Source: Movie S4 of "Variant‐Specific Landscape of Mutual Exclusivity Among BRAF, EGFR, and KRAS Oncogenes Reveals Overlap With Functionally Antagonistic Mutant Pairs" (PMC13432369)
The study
The authors use tumour and cell-line sequencing data to ask which BRAF, EGFR and KRAS variants are found together or apart, then switch on a second oncogene in cultured cancer cells and follow the cells by live imaging.

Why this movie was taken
LS513 human intestinal adenocarcinoma cells, which natively carry homozygous KRAS G12D, were stably transduced with a doxycycline-inducible lentiviral construct encoding EGFR A289V linked to GFP through P2A. They are a puromycin-selected polyclonal pool, here treated with 1 µg/mL doxycycline. Movie S3 is the matching untreated culture. Single panel: grey is phase contrast; green is GFP, reporting transgene expression. IncuCyte S3 images were taken every 12 h; the printed clock runs from day 0 to day 6. The paper does not say whether clock zero is exactly when doxycycline was added. Scale bar 400 µm; field 0.83 x 0.82 mm.

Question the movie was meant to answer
How do the number, growth, shape and GFP signal of these cells behave over six days with doxycycline, if they change at all?

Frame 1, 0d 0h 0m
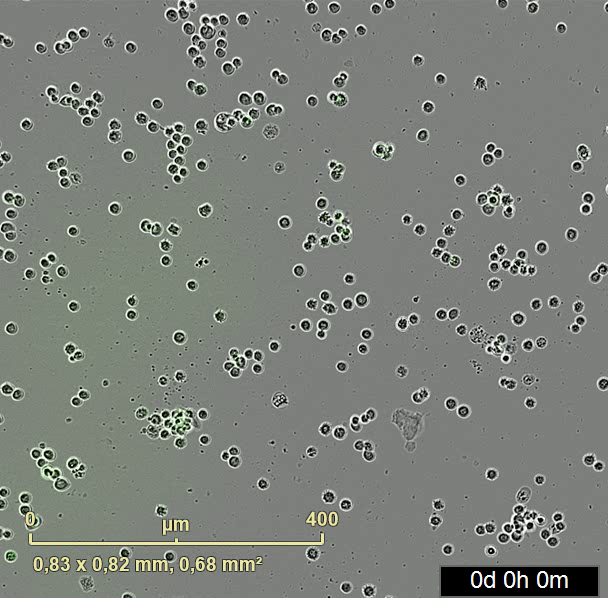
These are LS513 intestinal cancer cells, whose epithelial lineage normally attaches, spreads and grows as cohesive islands. Both KRAS alleles carry G12D, which hydrolyses GTP poorly and so keeps the RAF-MEK-ERK and PI3K pathways driven with little need for receptor input. Doxycycline lets the transactivator switch on EGFR A289V, an extracellular-domain mutant known from other work to favour the active receptor, which feeds RAS from upstream. The experiment asks whether that second drive helps these cells, makes no difference, or pushes signalling beyond what they tolerate. Because P2A releases GFP from the same transcript as the receptor, GFP reports transgene expression, not EGFR activity, and its level should vary across a polyclonal pool.

At clock zero the culture is sparse and barely spread: a few hundred round, halo-ringed cells sit singly or in small clumps, as expected of recently seeded cells, though seeding time is not given. Many have knobbly, granular outlines, and debris lies around some clumps, so part of the population is probably stressed or dying already. GFP is faint and confined to a few cells, mostly in clumps, consistent with early induction or promoter leak; dying cells may add autofluorescence. The diffuse haze on one side is uneven background, not expression.

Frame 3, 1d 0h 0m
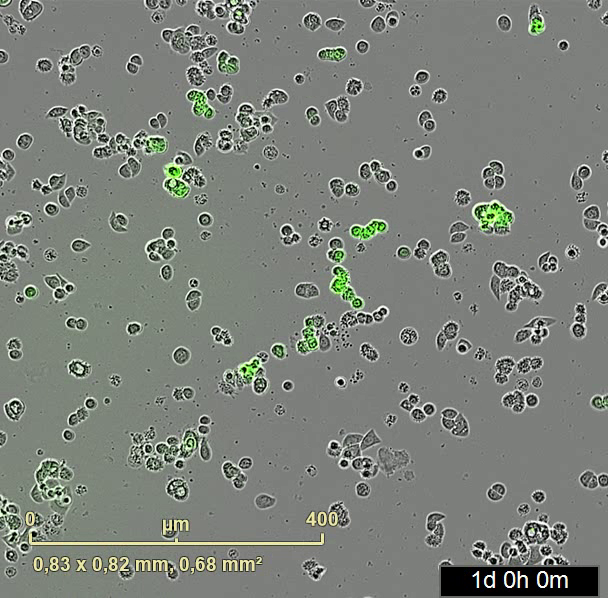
Over this day the inducible promoter comes on in a minority of cells, while part of the population attaches and begins to spread. GFP is clear by 12 h and brighter at 24 h, a pace that fits doxycycline-driven transcription followed by translation and GFP maturation. Some faintly positive clumps at clock zero became strongly positive, so that signal was probably early or leaky expression. The large debris-ringed clump stays weak, which fits autofluorescence better.

Most cells show little GFP despite puromycin selection, probably because integration site or silencing limits the inducible cassette. Positive cells often sit together, perhaps as related cells.

Many GFP-low cells have enlarged into angular, teardrop or paired shapes, so adhesion is working. The brightest cells mostly remain rounded in compact clumps, hinting at poorer spreading. However, many GFP-low cells are also round or knobbly, and thick cells look brighter, so harm from EGFR A289V is not yet shown. Cell number has not clearly surged, and the 12-h sampling resolves no divisions.

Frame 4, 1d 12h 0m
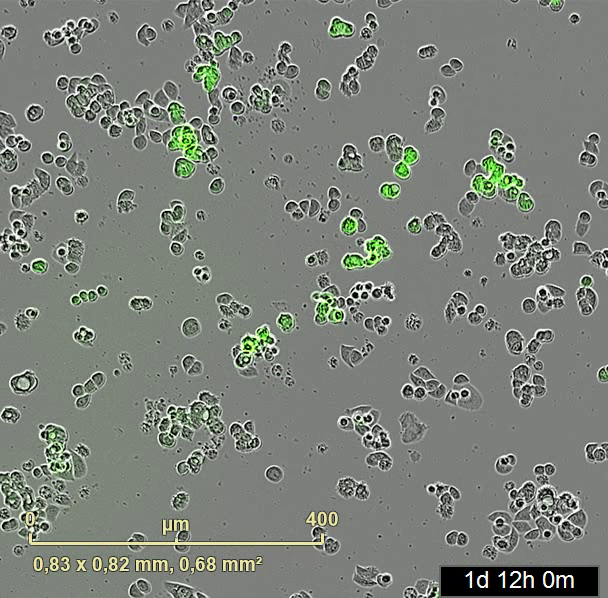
The pool is settling into cohesive groups, and GFP-expressing cells take part in this. Allowing for a small shift of the field, most GFP-positive groups can be matched to the previous time point, so they have persisted. A weakly positive cell below the four-cell chain is now brighter and larger, as expected while GFP accumulates under continued induction. The chain itself has apparently separated into two pairs, while the strand below it has drawn into a compact cluster, probably through movement and cell-cell adhesion.

Several positive cells now look larger, smoother or angular, which weakens my earlier hint that the brightest cells spread poorly. GFP-low cells are flattening too, forming polygonal islands with tight shared borders.

Knobbly cells and small, refractile spheres persist, mostly GFP-low, so transgene expression does not single out the stressed cells. Islands look somewhat fuller, perhaps with some division, but no clear surge or selective loss is visible.

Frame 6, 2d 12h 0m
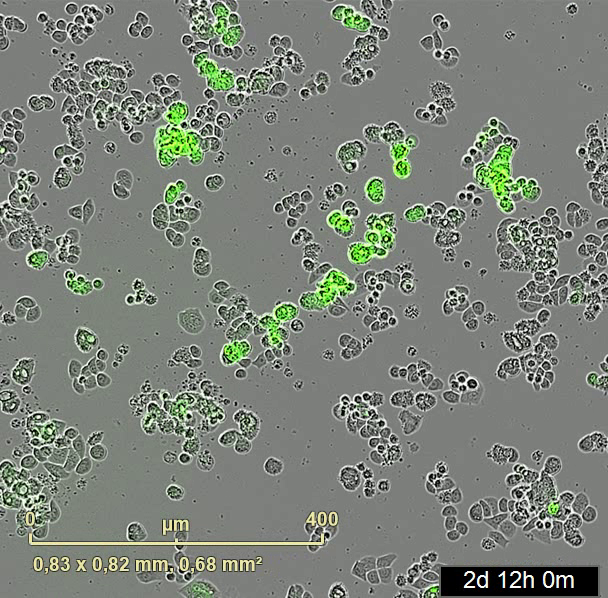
The culture is now expanding, and the GFP-expressing cells persist with it. Cells cover about 44% of the field, up from 32% a day ago, and many GFP-low islands hold more cells. One group of about four cells above the debris-ringed clump has become a patch of roughly seven, more likely by division than by merging, though mitoses fall between frames. Most GFP-positive groups remain traceable, brighter and larger. The single cell below the two separated pairs is now a bright two-lobed body, probably a divided pair. EGFR A289V expression has therefore not visibly eliminated or stopped these cells, although brightness can rise by accumulation or stacking without new cells.

New positive cells appear in two formerly dark islands, for different probable reasons. In one island a cell that was dark a day ago goes from faint to bright in place, as delayed promoter activation would do, although the untreated culture has an occasional bright cell too. At the other, two positive cells sit on the island's edge, facing the large positive cluster whose trailing cells have gone, so they probably detached and moved across.

Positive groups mostly form compact, lumpy masses, while some GFP-low islands lie flat and polygonal. Yet many GFP-low clumps are also piled up and knobbly, so this shape cannot be assigned to the receptor. Granular cells and debris remain, so some death probably accompanies growth.

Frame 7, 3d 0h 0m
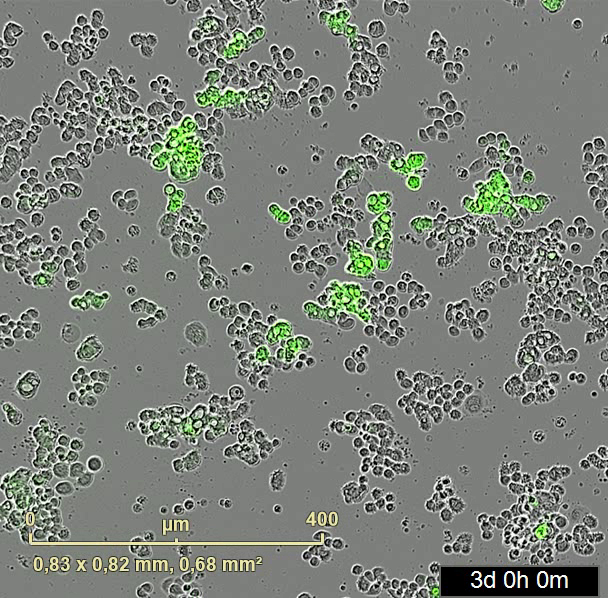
The culture keeps growing, but the cells have largely lost their flat shape over these 12 h. Islands that were polygonal with tight shared borders, such as those near the lower corners, are now clusters of round, bead-like cells. Because this happens across the field and mostly in GFP-low cells, it points to a shared cause in this well, such as a medium change, cooling or a change in medium condition, rather than EGFR A289V acting within cells. The untreated culture keeps its polygonal islands at this clock time, so the cause was not common to both. Mitotic rounding would not affect whole islands at once. Rounding also makes cells easier to count, so only part of the apparent increase is certain growth.

GFP-positive groups persist, but the largest are 10 to 25% dimmer. Rounded cells are thicker and should look brighter, and GFP is usually stable, so handling, focus or display scaling explains the dip better than promoter shutdown.

The four-cell group near the centre is now a longer column, capped by the oval positive cell that lay above it, so joining explains at least part of the length. The two-lobed body has left its place; a positive pair about 90 µm away, beside a GFP-low clump, may be the same cells, loosely attached. The debris-ringed clump keeps the GFP patch it has carried since day 2, so late induction there is likelier than the autofluorescence I suggested.

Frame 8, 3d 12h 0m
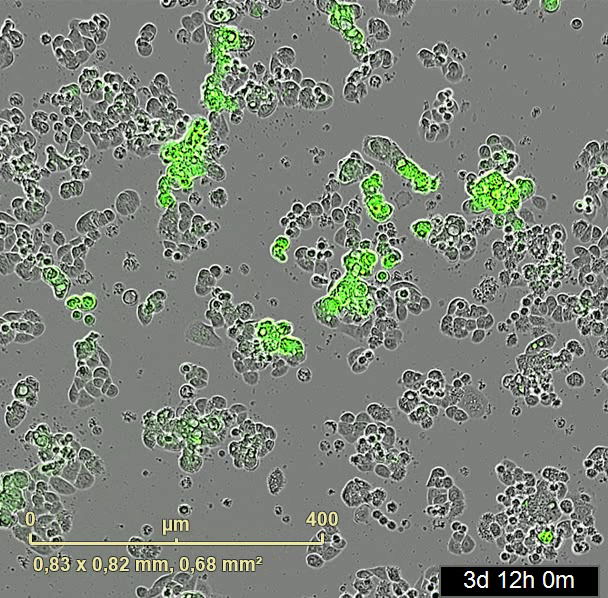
The cells recover much of their spread shape, so the rounding at day 3 was a passing, reversible state. Many GFP-low bead-like clusters again contain broad, angular cells with tight shared borders, which fits adhesions and cortical tension resetting after a disturbance. GFP rebounds in the same positive groups to about its level before the rounding, so that dip did not mean lasting loss of expression. Recovery is incomplete: small, refractile spheres and granular cells sit on or beside the islands, and some are probably dying. Cells cover slightly more of the field, 54% against 50%, but because spreading changes area and how many cells can be distinguished, net growth is unclear.

GFP-positive cells rearrange as well. The central column breaks up: its upper part persists as a short chain, while positive cells below now form one continuous mass with the neighbouring cluster. Near the top, two positive patches join into a strand, and the group beside the column draws out into a smooth cord continuous with GFP-low cells. Cohesion and movement therefore persist during EGFR A289V expression. Some previously dim cells brighten, but a small positive chain is now two round cells with smaller bodies, possibly local damage.

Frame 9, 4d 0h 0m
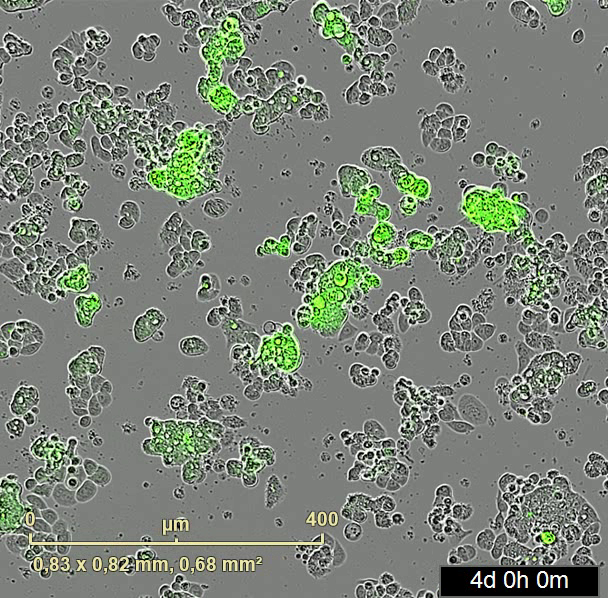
The cells pull together into tighter, multicellular colonies, probably as cadherin adhesion strengthens and actomyosin tension smooths the colony edge. The lumpy GFP-positive rosette on the right becomes an oval mass with a nearly continuous outline, and the positive group below the central mass rounds into a smooth dome. Some GFP-low or weakly positive islands also consolidate. In the large one at lower right, the smooth core widens into a flat, nearly borderless sheet beside a single bright cell. The untreated culture already contains such sheets without GFP, so EGFR A289V is not needed for this, though it could enhance it. With individual borders lost, cell number is hard to judge.

Round, ring-bordered bodies in the central positive mass could be lumens, vacuoles or rounded cells lying on it. The smooth cord has shortened, with a weakly positive round cell beside its tip, while neighbouring positive groups now form a looser chain.

The two small round positive cells I suspected were damaged are probably now one larger, irregular body, so lasting injury looks less likely. Granular GFP-low clumps persist, suggesting death continues alongside colony formation.

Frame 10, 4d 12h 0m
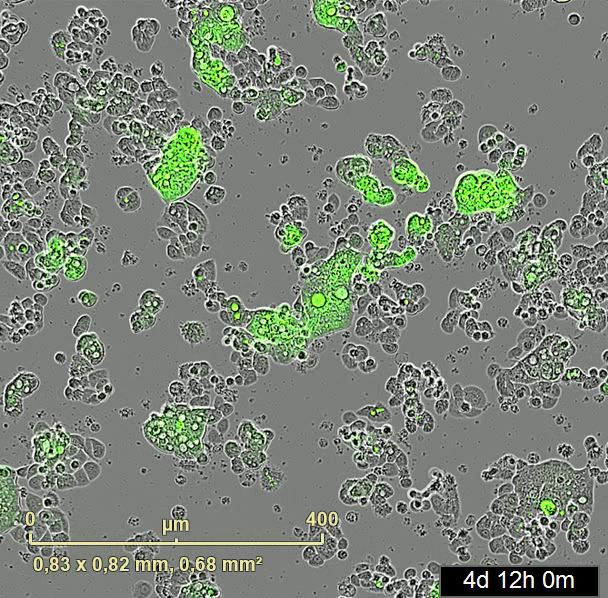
Colonies now diverge: some spread while others go on compacting, probably according to whether grip on the plastic outcompetes cortical tension. The central GFP-positive mass flattens into an angular sheet and its neighbouring dome loses its rounded outline, so the two are now continuous. The sheet's dimmer GFP probably reflects thinner cells, not less expression. Straight, taut margins suggest contractile actin along the edge, and the absence of visible internal borders fits cells pressed flat together, although fusion cannot be excluded. By contrast, the large lumpy positive cluster nearer the top draws into a compact oval with a smooth edge and brightens, as stacked cells would. The right-hand mass also stays thick and bright.

One round body in the central sheet is brighter than its surroundings, so a GFP-containing cell or GFP-filled space is likelier there than an empty lumen; the paler one remains ambiguous. The weakly positive lower-right sheet keeps spreading too, so strong transgene expression is not required.

Many GFP-low clumps stay beaded, and one smooth oval group becomes granular, probably dying. An isolated irregular positive body on the left is now small and round, so some positive cells may also be lost.

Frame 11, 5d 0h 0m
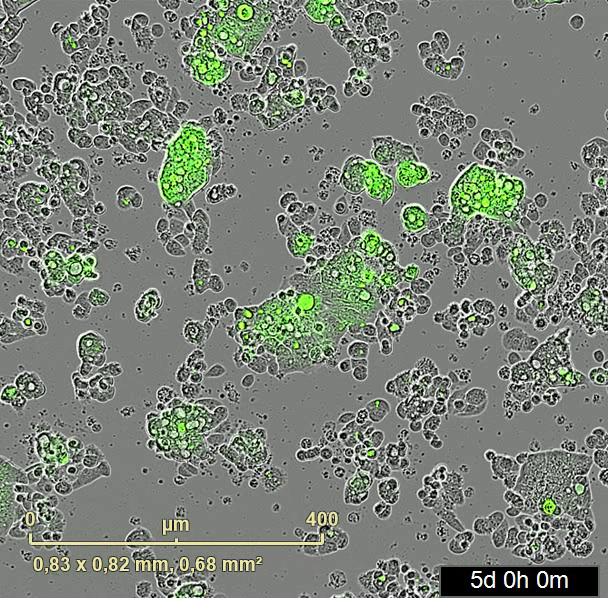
The central GFP-positive sheet keeps spreading and now draws in its neighbour, so the two form one broad, thin layer about 200 µm across. Its bright round body widens from about 18 to 22 µm and stays evenly filled, which fits a swelling GFP-filled space at least as well as an engulfed cell. Several paler bodies now lie in the sheet, so the earlier pale one cannot be followed with confidence. Fine parallel striations fill the thin part, which could be stress fibres or tension folds in stretched cells. Nearby positive groups now abut its upper edge, and the top colony flattens similarly, so positive cells still attach and spread.

GFP turns down for the first time since the passing dip at day 3. The right-hand and oval positive colonies stay thick, yet dim by roughly 10 to 20%, so thinning is not the whole explanation. More round, clear or GFP-filled bodies show inside them: lumens, engulfed cells or vacuoles. In KRAS-mutant lung cancer cells, an induced EGFR mutant causes such phase-clear vacuoles with macropinocytosis (PMC4478584), but GFP-low clumps here and the untreated culture also form them, so a link to EGFR A289V is only a guess.

Small bright GFP spots multiply in largely GFP-low clumps. Compact spots are rarer in the untreated culture but do occur there, so condensed dying cells or debris are likelier than late induction. Net growth remains unclear.

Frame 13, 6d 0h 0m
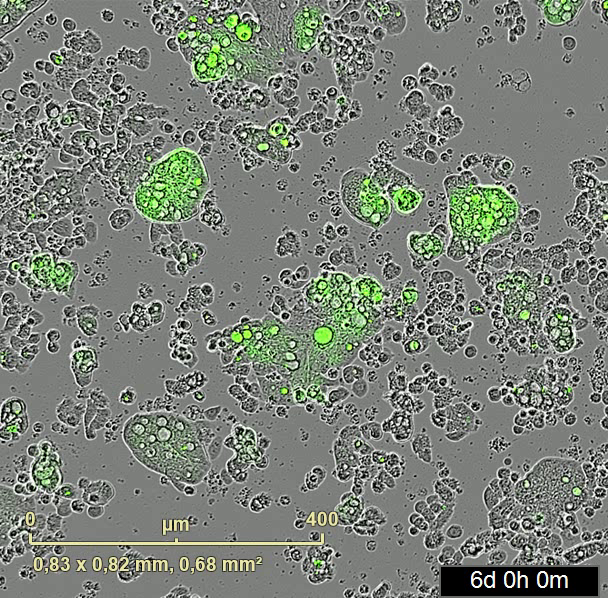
GFP-positive colonies keep merging and changing shape through the last day, while many GFP-low clumps break down into granular, refractile spheres, probably dying cells. The weakly positive, beaded cluster at lower left, already full of pale round bodies, becomes a smooth oval colony within 12 h and then holds that shape, so its cells either flatten tightly together or fuse. The top colony now reaches its positive neighbour through a thin, striated sheet. The central sheet draws back from part of its outline into thicker, vacuole-filled lobes joined by a striated bridge, as expected if tension overcomes adhesion in places.

GFP keeps dimming, even in the thick oval and right-hand colonies. These widen by only a small amount, so flattening may contribute, but doxycycline decay or weaker expression could too. The bright sphere in the central sheet stays smooth and uniform at about 21 to 24 µm, so a GFP-filled fluid space remains as plausible as an engulfed cell.

Over six days, positive cells attach, merge and persist alongside GFP-low ones. The untreated culture also forms borderless sheets and vacuole-like bodies, so EGFR A289V is not required for that form. There, however, most sheets give way to granular clumps by day 6, whereas here the sheets last. That contrast could reflect the receptor, but the untreated culture also began denser and crowded sooner.

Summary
LS513 cells start with constitutively active KRAS G12D, and doxycycline adds an active EGFR mutant upstream. GFP reports the shared transcript, not signalling. At 0d the cells are mostly round and sparsely scattered, with faint GFP. By 1d 12h they have attached and begun to form islands, and a minority express GFP strongly. GFP-low islands clearly enlarge by 2d 12h, and positive groups persist with them. The whole culture rounds up at 3d, with a brief GFP dip, and partly respreads by 3d 12h. The untreated culture (Movie S3) does not round up then, so the disturbance was probably local to this well.

From 4d, GFP-positive and some weakly positive clusters lose their visible internal borders and become smooth domes or thin sheets containing round bodies. Adhesion, contractility and spreading probably drive this, though fusion is possible. Brightness in the thick colonies turns down from 5d. By 6d, positive colonies have merged further, while many GFP-low clumps are granular and surrounded by small spheres and debris, probably from cell death.

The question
The movie answers partly. GFP-positive area rises from almost none at 0d to about 13% of the cell-covered area at 4d 12h, then falls to about 9% by 6d. Cells cover 18% of the field at 0d, 54% at 3d 12h and 73% at 6d. Part of the early rise is spreading and part of the late rise is debris, so growth is most convincing from 1d 12h to 3d 12h. The untreated culture expands by a similar factor to 3d 12h, from 26% to 76%, so these single fields show no clear slowing of the whole pool. Most cells here are GFP-low, however, so a cost to the expressing minority could be missed.

Shape changes most clearly: separate cells at 1d 12h become large, vacuole-like, smooth colonies at 4d 12h and 6d, mainly where GFP is or was detectable. Untreated cells also form borderless sheets, visible by 3d 12h, and vacuole-like bodies, so EGFR A289V is not required for either. It could still favour or prolong them. Positive cells are not visibly eliminated, and neither a growth advantage nor slowed division is shown. A denser-matched untreated well and a doxycycline-treated GFP-only control are needed.

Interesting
First, positive colonies may be fusing. A GFP-low cluster at lower right gains one bright cell by 2d 12h; by 4d it includes a borderless, weakly positive sheet beside that cell. GFP could have spread through shared cytoplasm, but late induction or flat, tightly joined cells fit too. Confidence is low. Mixing cells with differently labelled nuclei and staining membranes would test this.

Second, round bodies accumulate in smooth colonies, some clear and some GFP-filled; one GFP-filled sphere widens from about 18 µm at 4d 12h to 23 µm at 5d 12h. Their presence is fairly certain; their identity is not. Adding mutant EGFR to KRAS-mutant lung cancer cells causes macropinocytic vacuolation and loss of viability (PMC4478584), but untreated LS513 cells form similar bodies here. Lumens or engulfed cells also fit. Confocal imaging with dextran uptake, LAMP1, apical markers and nuclear stain, in both conditions, would separate these.

Third, smooth colonies outlast their surroundings here. GFP-low clumps deteriorate while positive colonies remain cohesive, and in the untreated culture most sheets break into granular clumps by 6d. This could reflect protection by EGFR, competition, medium exhaustion in the denser untreated well or loss of GFP from dying cells. The contrast is moderately certain, its cause is not. Caspase imaging in sorted and mixed cultures at equal density, with medium changes and EGFR inhibition, would help.

